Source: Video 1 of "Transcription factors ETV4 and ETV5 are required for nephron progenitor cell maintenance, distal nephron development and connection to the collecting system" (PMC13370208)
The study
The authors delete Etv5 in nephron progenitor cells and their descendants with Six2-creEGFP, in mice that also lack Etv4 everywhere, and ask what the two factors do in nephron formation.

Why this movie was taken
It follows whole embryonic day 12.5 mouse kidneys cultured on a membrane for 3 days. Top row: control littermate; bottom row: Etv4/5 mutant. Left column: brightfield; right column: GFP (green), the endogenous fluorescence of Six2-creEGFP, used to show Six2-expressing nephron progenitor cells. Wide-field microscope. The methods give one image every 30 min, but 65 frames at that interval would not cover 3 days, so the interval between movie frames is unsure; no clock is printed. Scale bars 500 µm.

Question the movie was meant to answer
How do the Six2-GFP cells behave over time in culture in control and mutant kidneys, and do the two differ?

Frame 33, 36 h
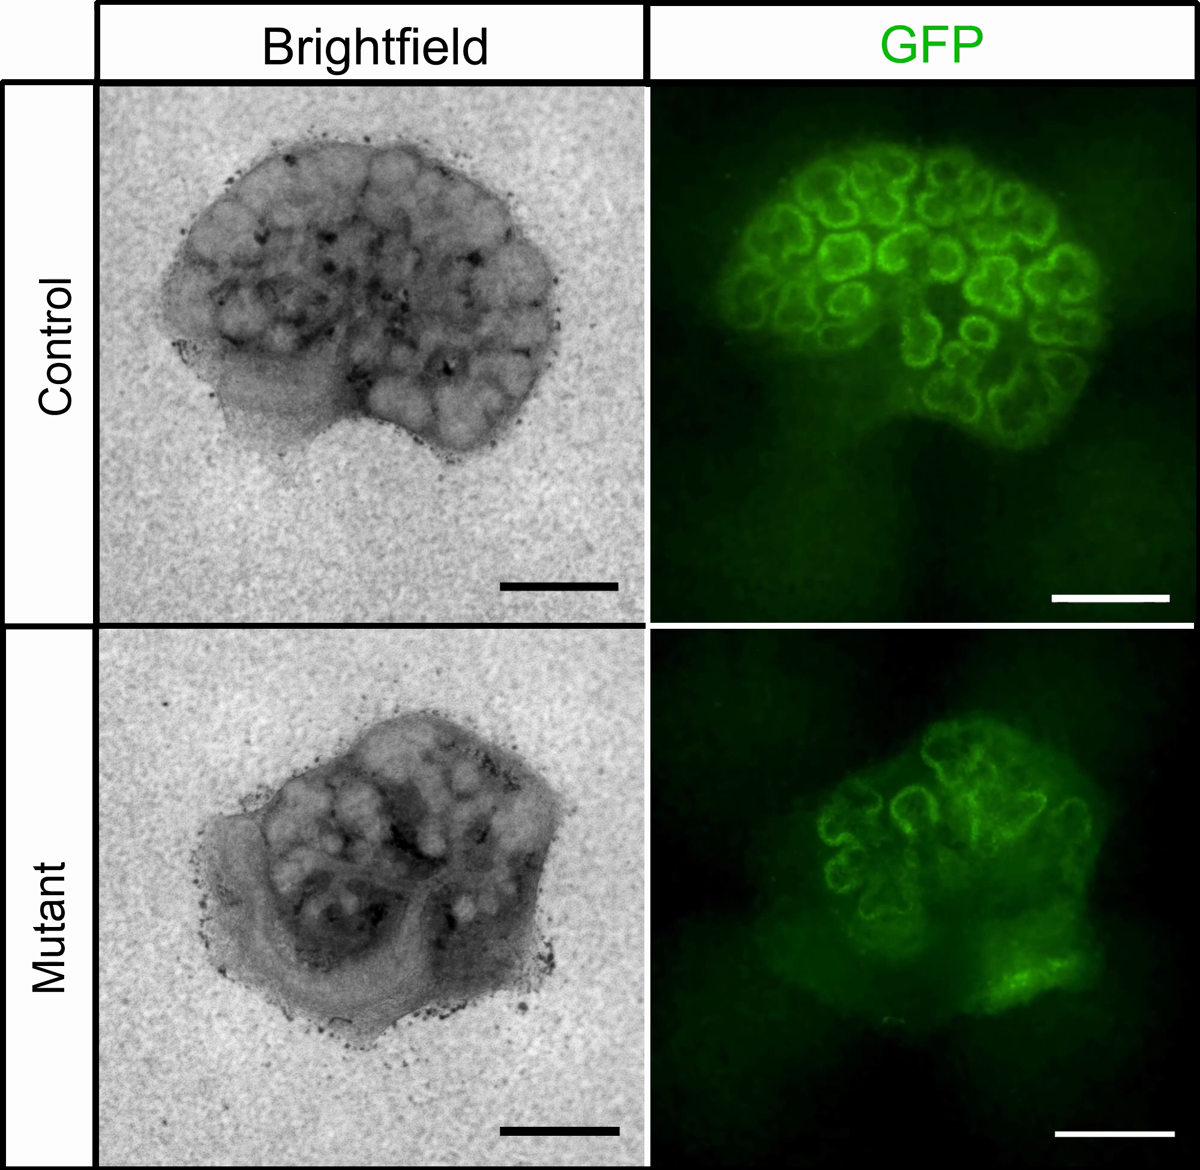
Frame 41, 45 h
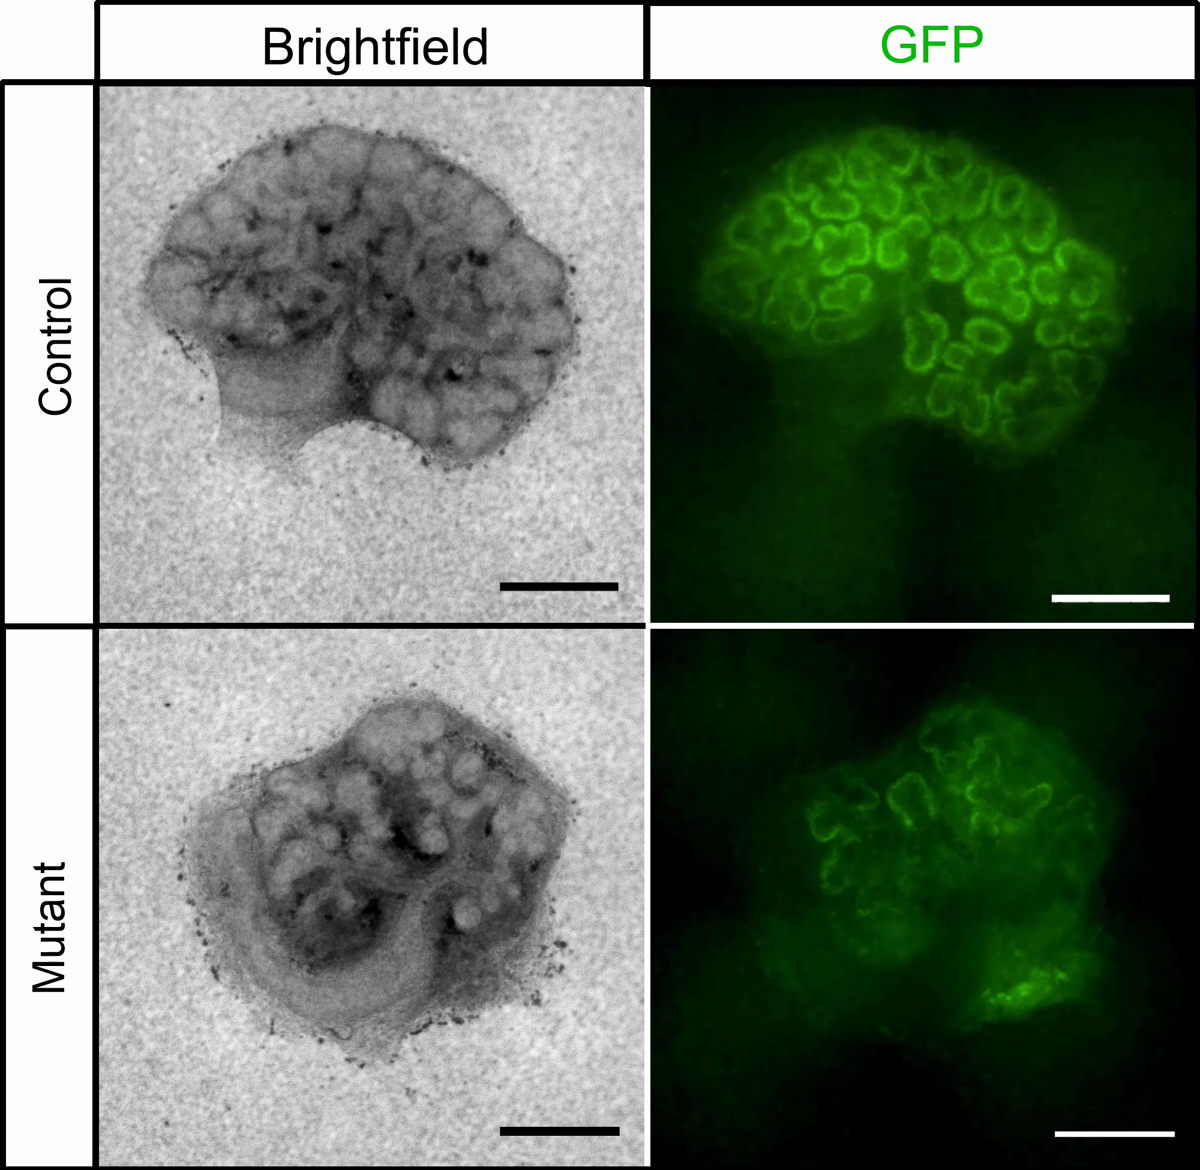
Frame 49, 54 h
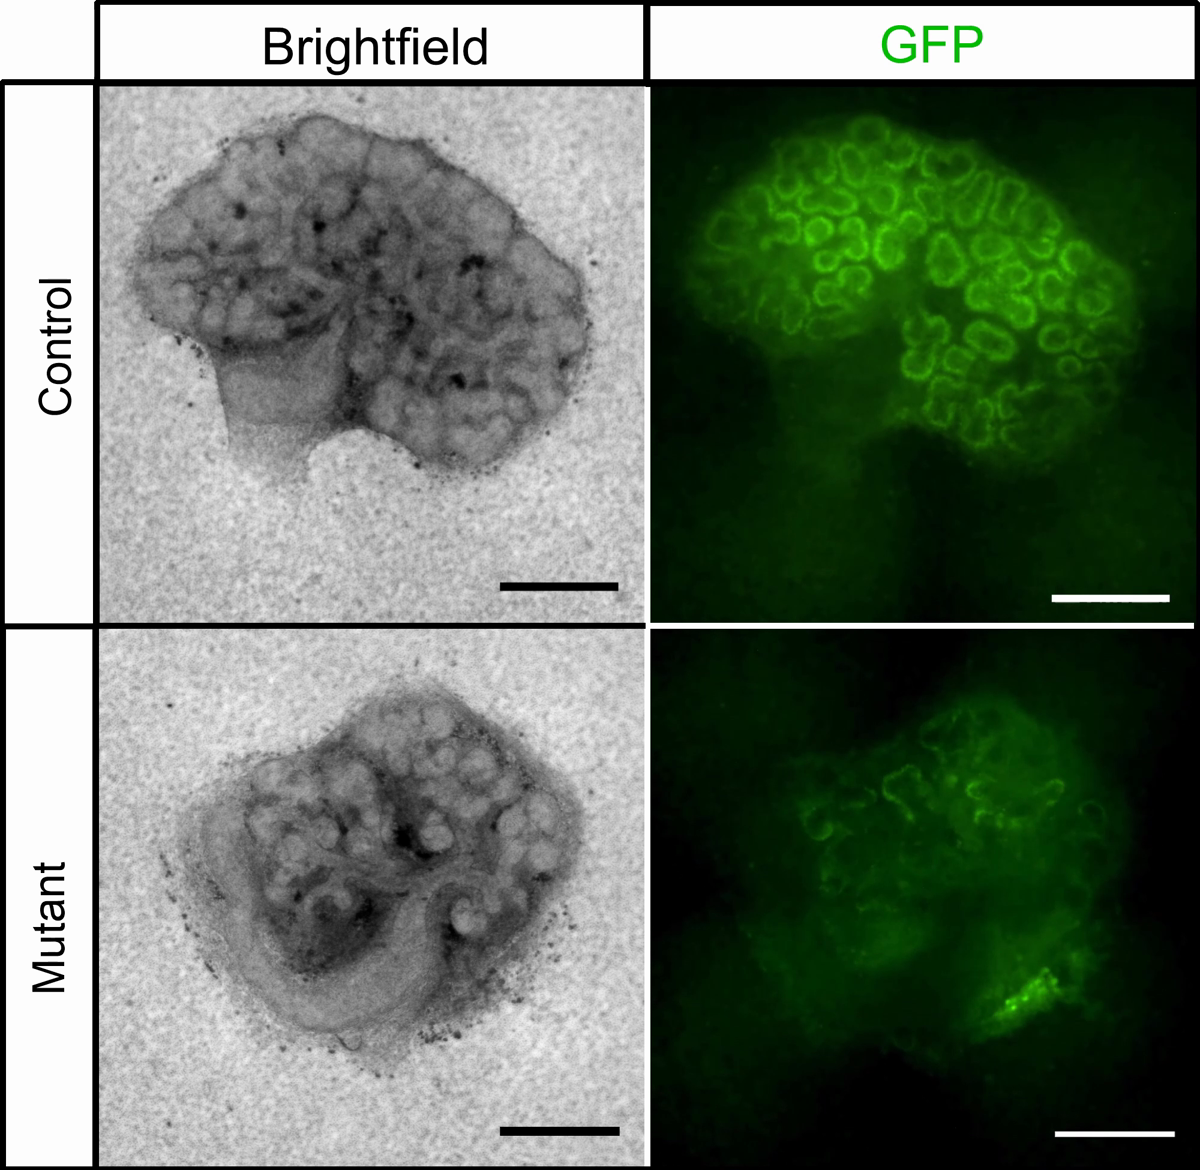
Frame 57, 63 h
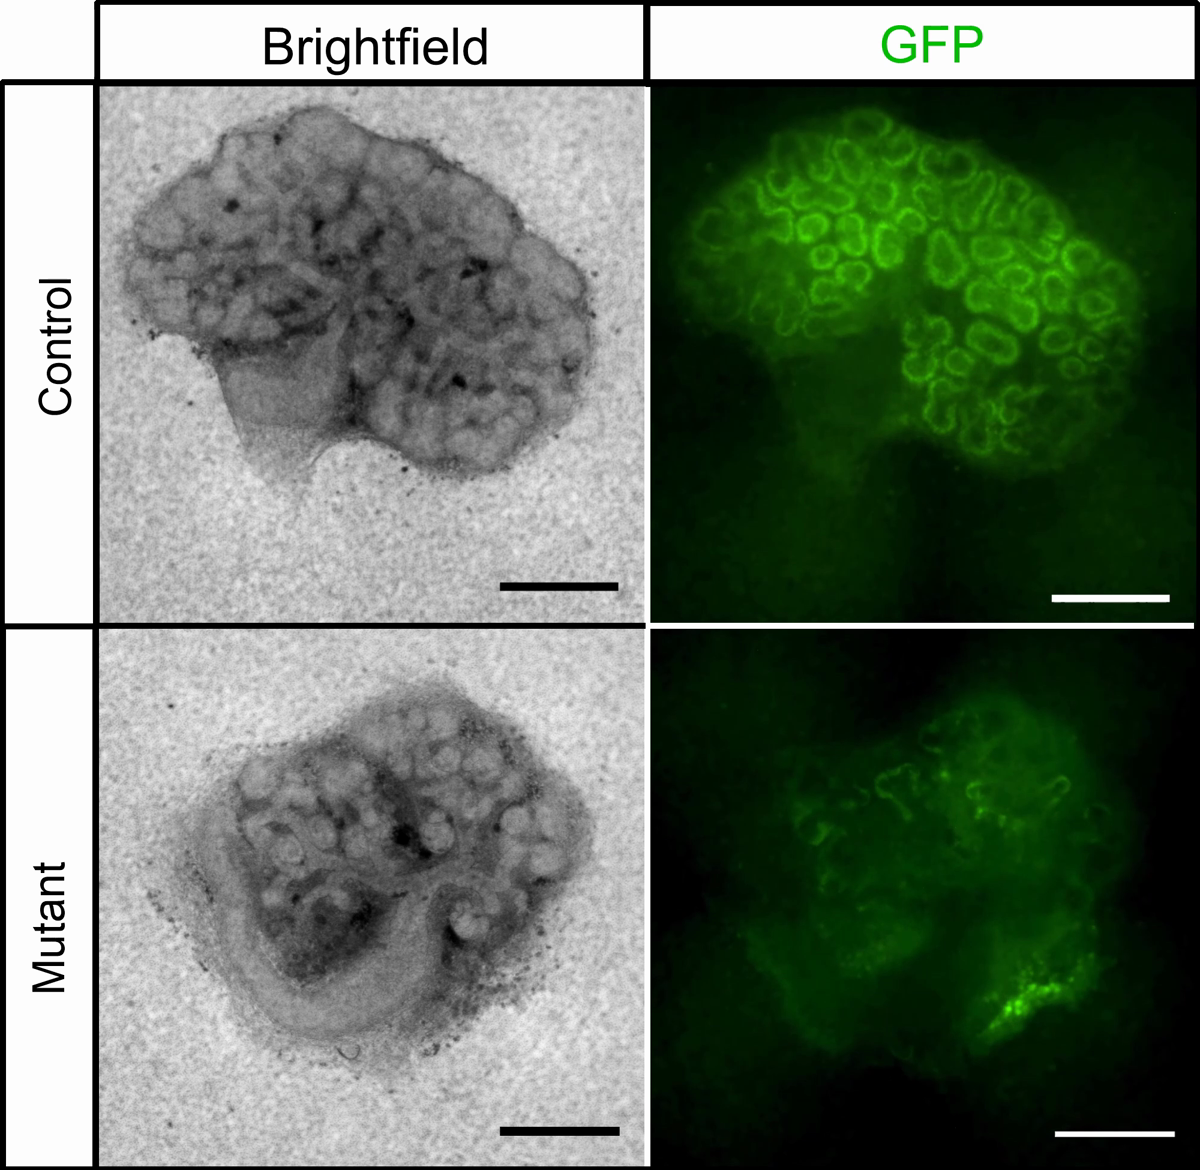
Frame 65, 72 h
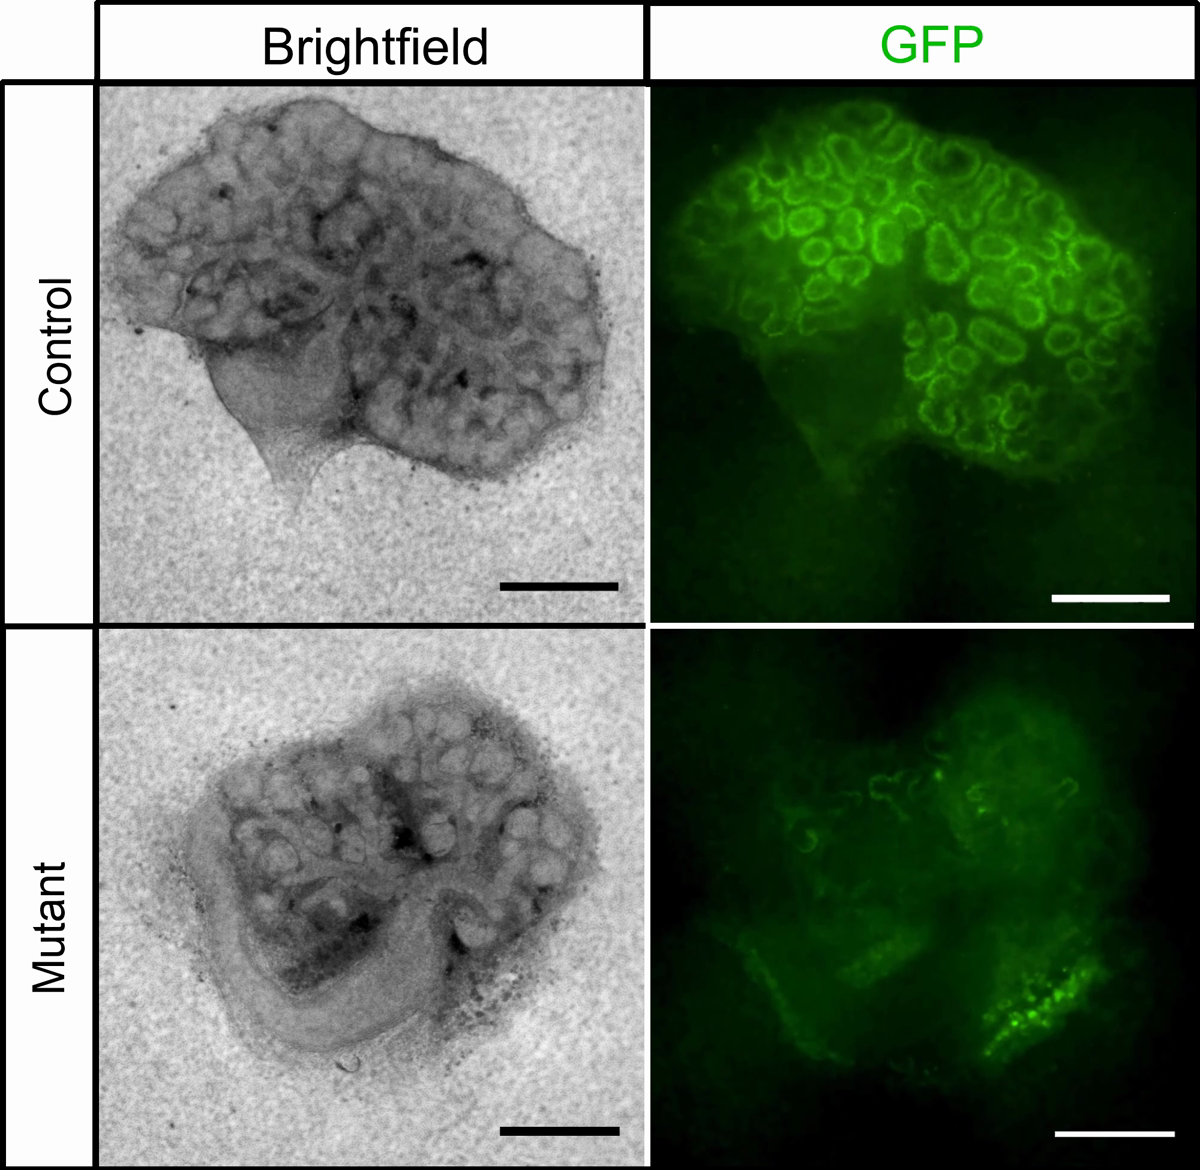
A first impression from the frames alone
Rounded epithelial-looking bodies become distinct as neighbouring Six2-GFP caps fade, and some gain an inner curve. Seen: pale rounded bodies sharpen in brightfield from about 36 h where GFP is weakening, persist to 72 h, and some show a curved inner line or paler centre by about 63 h. Established: progenitors that commit lose Six2 and form renal vesicles beneath and beside tips, which later curve. Inference: part of the pool may be used up by early commitment rather than death. Bare ureteric tips or flattening tissue that comes into focus could look alike.

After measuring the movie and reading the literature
Early nephron-like bodies appear as stem-cell caps fade
In one cultured mutant mouse kidney the glowing nephron stem-cell caps fade while round bodies grow beside them; at least one folds like an early nephron, but the movie alone cannot show that the stem cells turned into these bodies.

Nephron progenitors sit as caps on ureteric tips and carry Six2-GFP. When they commit they lose Six2 and round up as vesicles beside the tip, which later curve (established). Does the mutant kidney show such bodies while its caps fade, and does that mean the caps are being used up?

The decisive tests, a lineage label, a ureteric marker and a death marker, are absent from the movie and cannot be run. What follows is shape and brightness in one mutant kidney.

The bodies are real. Pale round structures with dark edges stand in the crooks of the tree, beside the ureter and in the outer lobe. I kept four of six that I tracked. All four have sharper, rounder edges than at least 96% of random points in the same kidney from frame 29 on, thus earlier than the 36 h first given, and grow from 85-102 to 136-161 um. Against blank membrane the edge slope is weaker evidence, marginal for D. An inner line is clear in one (B), moderate in D, weak in A and absent as a trend in C. Meanwhile bright GFP rims fall from 0.23 to 0.05 of the tissue, against 0.28 to 0.16 in control. Tissue thinning helps the bodies to show.

What are they? A capped tip should be ringed by GFP. Four reference tips reach 0.88-0.98 coverage. B, once distinct, stays at 0.04-0.23; but D reaches 0.88, and A and C are intermediate. One mutant lobe that begins as a ringed tip loses its ring and breaks up into several bodies. So B is very probably a nascent nephron, A probably; C, D and other outer-lobe bodies may include bare tips. An automated count failed its blank test, so I cannot say that the mutant makes more bodies than control.

GFP fell well ahead of the neighbourhood at A and B, only slightly so at C, D and F, and the reverse at E. This does not establish descent from the caps.

That the pool is spent by early commitment is the paper's own conclusion from other data: ectopic Wnt4, nephron clusters under tips, and gene expression. Its day-3 explants hold nephron segments beside KRT8 tips, and Fig. 2E prints this kidney. The nearest other work, with the lineage label missing here, is PI3K inhibition in Six2-GFP;tdRFP explants (PMC4400645).

The observation holds; the interpretation is plausible but untested by this movie, and what is new is a small timetable.

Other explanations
1. Bare ureteric tips that lost their cap. For: ring test does not exclude A, C or D; mutant lobe 2 at x 520 y 820 is ringed (0.92 at frame 17), loses its ring (0.04 at frame 49) and by then has broken up into several bodies. Against: B's slit and lack of ring; internal lines in D and weakly A. About 15% B, 20-25% A, 35-40% C and D; likely for some outer-lobe bodies.
2. Thinning reveals bodies already there. For: interior brightens by about half, area nearly doubles, both kidneys. Against: bodies grow and B changes shape. Probably adds to sharpness; about 10-15% as the whole account.
3. Nephrons form as usual and caps are lost by death or failed renewal. For: no lineage trace or body count; no caspase or TUNEL hit in the paper's text. Against: ectopic Wnt4 in the caps. About 30%.
4. Bleaching alone. Against: control mean GFP falls 100 to 86 while mutant falls 78 to 45. About 5%. Silencing of the Six2 reporter without commitment cannot be excluded by this comparison.
5. Early cysts. About 5%; curve and internal line fit better with comma/S bodies.

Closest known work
PMC4400645 (opened) is the nearest: time-lapse of cultured Six2-CreGFP;tdRFP kidneys in which PI3K inhibition rapidly exhausts GFP+ progenitors as they become GFP-negative/RFP-positive structures; apoptosis mainly outside SIX2+ cells. Same: cap GFP lost as nephron structures form, live, in explants. Differs: drug rather than Etv4/5 loss, and it has the lineage label.
PMC13370208 (source, opened): same movie, same conclusion of premature differentiation.
PMC5117151 (abstract only): differentiation needs Six2 to fall.
Barak 2012 and Di Giovanni 2015 are known only through the source paper's citations, not opened.
Left as new: only a brightfield timetable for four bodies in one Etv4/5 mutant explant.

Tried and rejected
My first reading that the four bodies are 'never ringed' by GFP was by eye; the measured test did not bear it out for D and left A and C unclear, so the claim was narrowed to B. Automated disc count: timed out (24), then density inside tissue (mutant 41-63, control 49-79 per 1e5 px) was no higher than on blank membrane (64-91), so it detects noise and no count is claimed (28). Whole-kidney vesicle-scale variance fell in both kidneys, not informative (18). Scale-bar registration failed (4, 15, 16) and was replaced by outline correlation, dx 552-554, dy 0 to -2 (18, 34). Bodies E and F were dropped as identity cases but are reported (23, 35).

